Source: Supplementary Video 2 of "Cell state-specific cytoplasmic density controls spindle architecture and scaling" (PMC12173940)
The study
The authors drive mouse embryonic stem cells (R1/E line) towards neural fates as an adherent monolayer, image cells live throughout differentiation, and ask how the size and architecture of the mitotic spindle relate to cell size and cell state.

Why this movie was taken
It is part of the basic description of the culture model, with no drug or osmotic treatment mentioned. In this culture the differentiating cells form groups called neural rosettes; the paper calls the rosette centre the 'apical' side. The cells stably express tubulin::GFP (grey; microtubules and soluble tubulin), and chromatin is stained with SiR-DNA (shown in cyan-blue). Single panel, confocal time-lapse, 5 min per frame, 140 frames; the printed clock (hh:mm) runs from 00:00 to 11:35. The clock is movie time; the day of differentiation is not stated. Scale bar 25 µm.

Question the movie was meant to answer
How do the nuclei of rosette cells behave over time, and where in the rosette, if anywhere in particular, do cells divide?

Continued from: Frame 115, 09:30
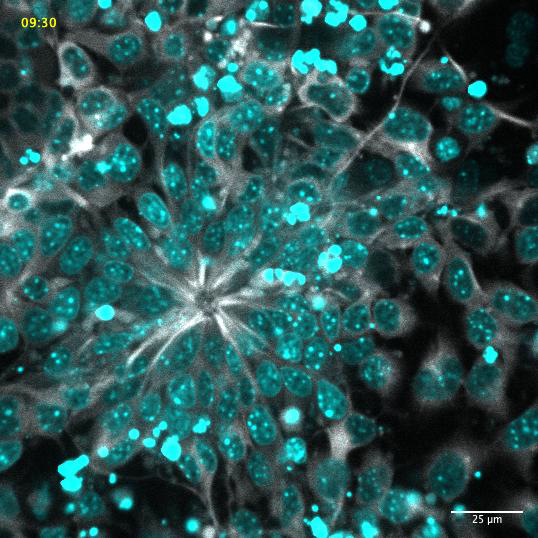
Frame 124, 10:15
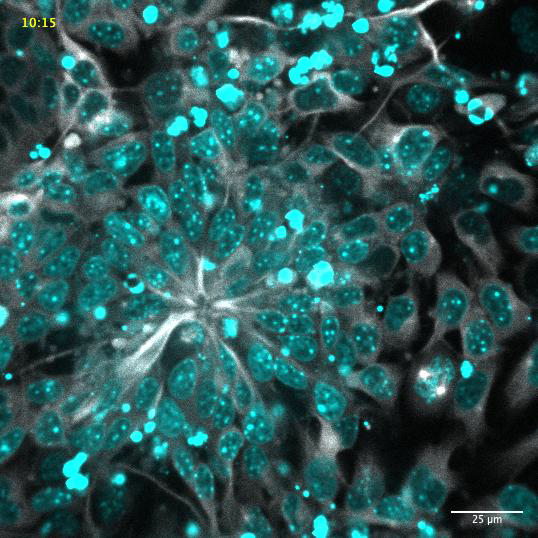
Apical mitosis clearly resumes in the rosette, with two neighbouring cells entering mitosis beside the centre. Nuclei on this flank, about 14 µm from the centre, still have interphase-like texture at 09:50. By 10:00 one is replaced by clumped chromatin with tubulin foci, and by 10:15 its chromosomes form a compact bar, probably an edge-on metaphase plate. The adjacent cell lags: by 10:10 its chromatin lies beside a tubulin-rich core in a tubulin-poor, rounded space, fitting prometaphase. The likely precursor nuclei were already apical for at least 25 min, so any longer migration would have come earlier. The neighbouring microtubule bundle thickens and bows around the rounding cell, perhaps pushed aside by it, though focus may contribute.

Outside, a tubulin focus indenting a nucleus at 09:30 gives way by 10:10–10:15 to two intense foci about 8 µm apart among condensing chromosomes, probably separated spindle poles. Meanwhile, chromatin with sharp hollows appears in another outside cell and in the rosette, probably continuing apoptosis.

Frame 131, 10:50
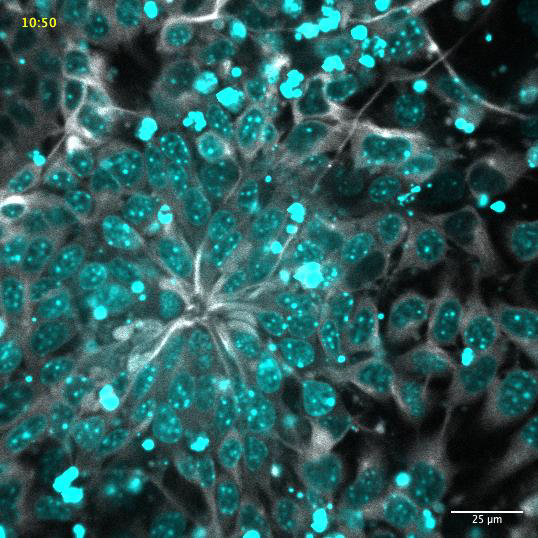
The spindle poles seen in the outside cell at 10:15 lead to a complete division. By 10:20-10:30 they have become a dense diamond-shaped spindle around the chromosomes. At 10:35 two sets lie about 13 µm apart with spindle microtubules between them, so anaphase began after 10:30, and by 10:40 a thin, bright tubulin strand joins them, probably the central spindle narrowing to a midbody bridge. It then dims.

In the rosette, the paired apical mitoses give way to small, dim nuclei by 10:35, fitting exit, although anaphase was not resolved. On another flank a coarsely granular nucleus about 19 µm from the centre at 10:15 is replaced by condensed chromosomes 14 µm out at 10:20, in a cell whose dark cytoplasm tapers basally. By 10:25 they lie between two spindle poles 9 µm out; they form a compact bar at 10:45 and a smooth, round nucleus by 10:50. This is a further apical mitosis, with a short inward shift at its onset; its sister set is not visible.

About 34 µm out, a coarsely granular nucleus at 10:25 is followed by irregular bright chromatin, then a small hollow body by 10:40, probably apoptosis. The radial bundles still converge centrally, although the thickest has thinned, perhaps as mitotic rounding ended.

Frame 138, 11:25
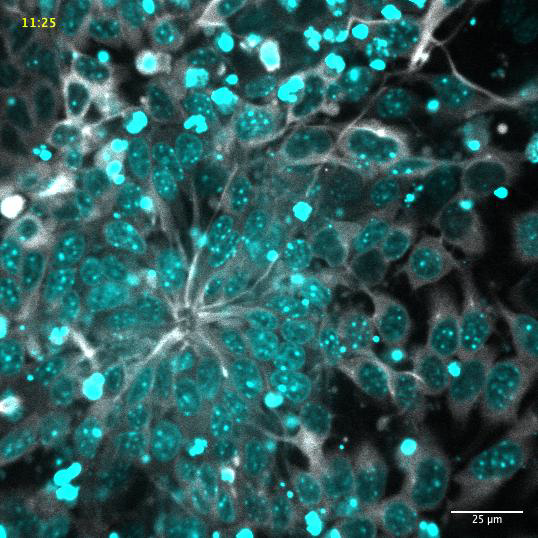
Cell death leads the changes beyond the basal margin, while one more rosette cell divides apically. Near the centre, chromosomes ring a tubulin core at 10:55 in a rounded, tubulin-poor cell, spread around a spindle at 11:00-11:05, compact at 11:10 and form a short bar along the rim at 11:15, about 14 µm from the centre. From 11:20 a small, dimmer nucleus lies at the same place, fitting mitotic exit with the sister outside the imaged plane.

A rosette cell with fragmented chromatin about 35 µm from the centre gains a dense tubulin::GFP halo by 10:55, probably as its cytoplasm shrinks. Its chromatin becomes one bright lump and lies roughly 8 µm further basally by 11:25. A tubulin-poor space opens nearby between radial bundles from about 11:10, perhaps as cells rearrange around it.

Outside, two smooth chromatin rings with sharp hollows are clear at 11:10 and collapse into solid lumps by 11:25, supporting apoptosis. A tubulin-rich cell elsewhere rounds into an intense ball between 10:55 and 11:10, probably degenerating. Between the recent daughters, a short, bright tubulin bar at 11:00 is probably their midbody. The rosette's bundles still converge centrally, so polarity persists, although the lobed tubulin-rich processes on one flank disappear, perhaps by leaving focus.

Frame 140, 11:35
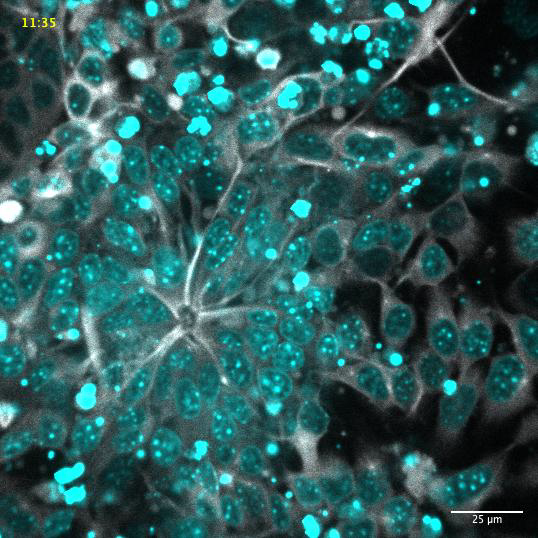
The rosette ends the movie in another mitotic lull: I see no new condensed plate, spindle or sister sets beside its centre. Interphase nuclei border it, including the small nucleus left by the last apical mitosis, still about 15 µm out. Its polarity persists, with microtubule bundles converging on a small apical ring. One bundle now appears continuous for nearly 60 µm to a tubulin-rich basal cell, consistent with a long radial process, although focus may have revealed it.

Outside, a spread cell's large interphase nucleus is present at 11:30 but gone by 11:35, when a blebbed, tubulin-containing mass lies there with a bright chromatin lump. The cell may have died or detached, but drifting dead material could explain the mass. A neighbouring nucleus shifts about 12 µm toward the vacated site.

Across the movie, some twenty rosette mitoses were in the imaged plane and nearly all lay within about 20 µm of the centre. Several nuclei were followed inward before dividing, and several daughters outward afterwards, so interkinetic migration was seen in both directions, once in a single lineage. Outside cells divide without a shared centre.

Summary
Neural progenitor-like cells maintain a pseudostratified rosette: their microtubule bundles converge on a shared apical centre, with interphase nuclei staggered along the radius. Some twenty rosette mitoses pass through the imaged plane, nearly all within about 20 µm of that centre, in clusters (00:00-00:50, 01:55-03:00, 04:15-07:05, 08:20-09:25, 10:00-11:20) separated by lulls. Chromatin typically condenses in a rounding, tubulin-poor cell, aligns on a spindle at the rim and separates, most often parallel to the rim (sister sets at 00:35, 00:40, 02:35, 05:15 and 06:05), sometimes obliquely (02:30, 07:00) and once probably along the radius (09:10-09:25). Nuclei run inward before mitosis and some daughters travel 10-20 µm outward within 15-30 min after it. Outside, spread cells complete mitosis without a shared centre, with spindle, separated chromatids and often a midbody bridge (02:15-03:00, 05:05-05:40, 10:15-11:00). From about 06:35, chromatin collapse and fragmentation, probably apoptosis, becomes prominent in the rosette's mid-to-basal zone. Polarity survives to 11:35, with bundles still meeting at the centre.

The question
The movie answers it: rosette cells divide beside the apical centre, and nuclei move toward it to divide and away from it afterwards. Inward, one nucleus went from about 31 µm (00:40) to 8 µm (01:20) and another from 37 µm (05:45) to 10 µm (06:00). Outward, daughters went from 17 to 29 µm (02:30-03:00), 9 to 18 µm (04:40-05:00), 9 to 30 µm (06:05-06:30) and 20 to 31 µm (07:00-07:15). The 05:45-06:30 lineage shows both legs, so interkinetic nuclear migration is directly visible. This fits human rosettes, where mitosis lies at the lumen and nuclei migrate radially (PMC4608579). What stays open is how general it is: most interphase nuclei made no long run during the movie, S phase is not marked, and one plane often hides a sister. Condensed nuclei 30 µm or more out were dying, apart from the one that then ran inward.

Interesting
Condensation began before arrival: chromatin was thread-like or splayed at 16 µm (01:00), 22 µm (04:50) and 37 µm (05:45), and the last covered about 15 µm in 5 min with dark cytoplasm trailing behind. Prophase signals may trigger fast transport, or mitotic rounding toward the apical attachment may pull the chromosomes in. The order is clear, the cause a guess. Test with a cell-cycle reporter, faster 3D imaging, and dynein or myosin inhibition.

Sister nuclei behaved unequally: after the 02:30, 06:05 and 07:00 anaphases one daughter went out to about 30 µm while the other stopped at 14-20 µm. Crowding at the apical surface, proposed for zebrafish retina (PMC7538155), could push out whichever finds a gap; different fates are another possibility. Three pairs are too few to decide. Test with 3D tracking of many pairs and fate markers.

Dying rosette nuclei fragmented mainly away from the apex, some in succession along one radius (08:40-09:30). This could be normal culling, or stress: SiR-DNA can cause DNA damage responses (PMC5962532), worsened by light (PMC10509460). I am fairly confident of death, unsure of cause. Test with a caspase reporter and unstained or low-light controls.

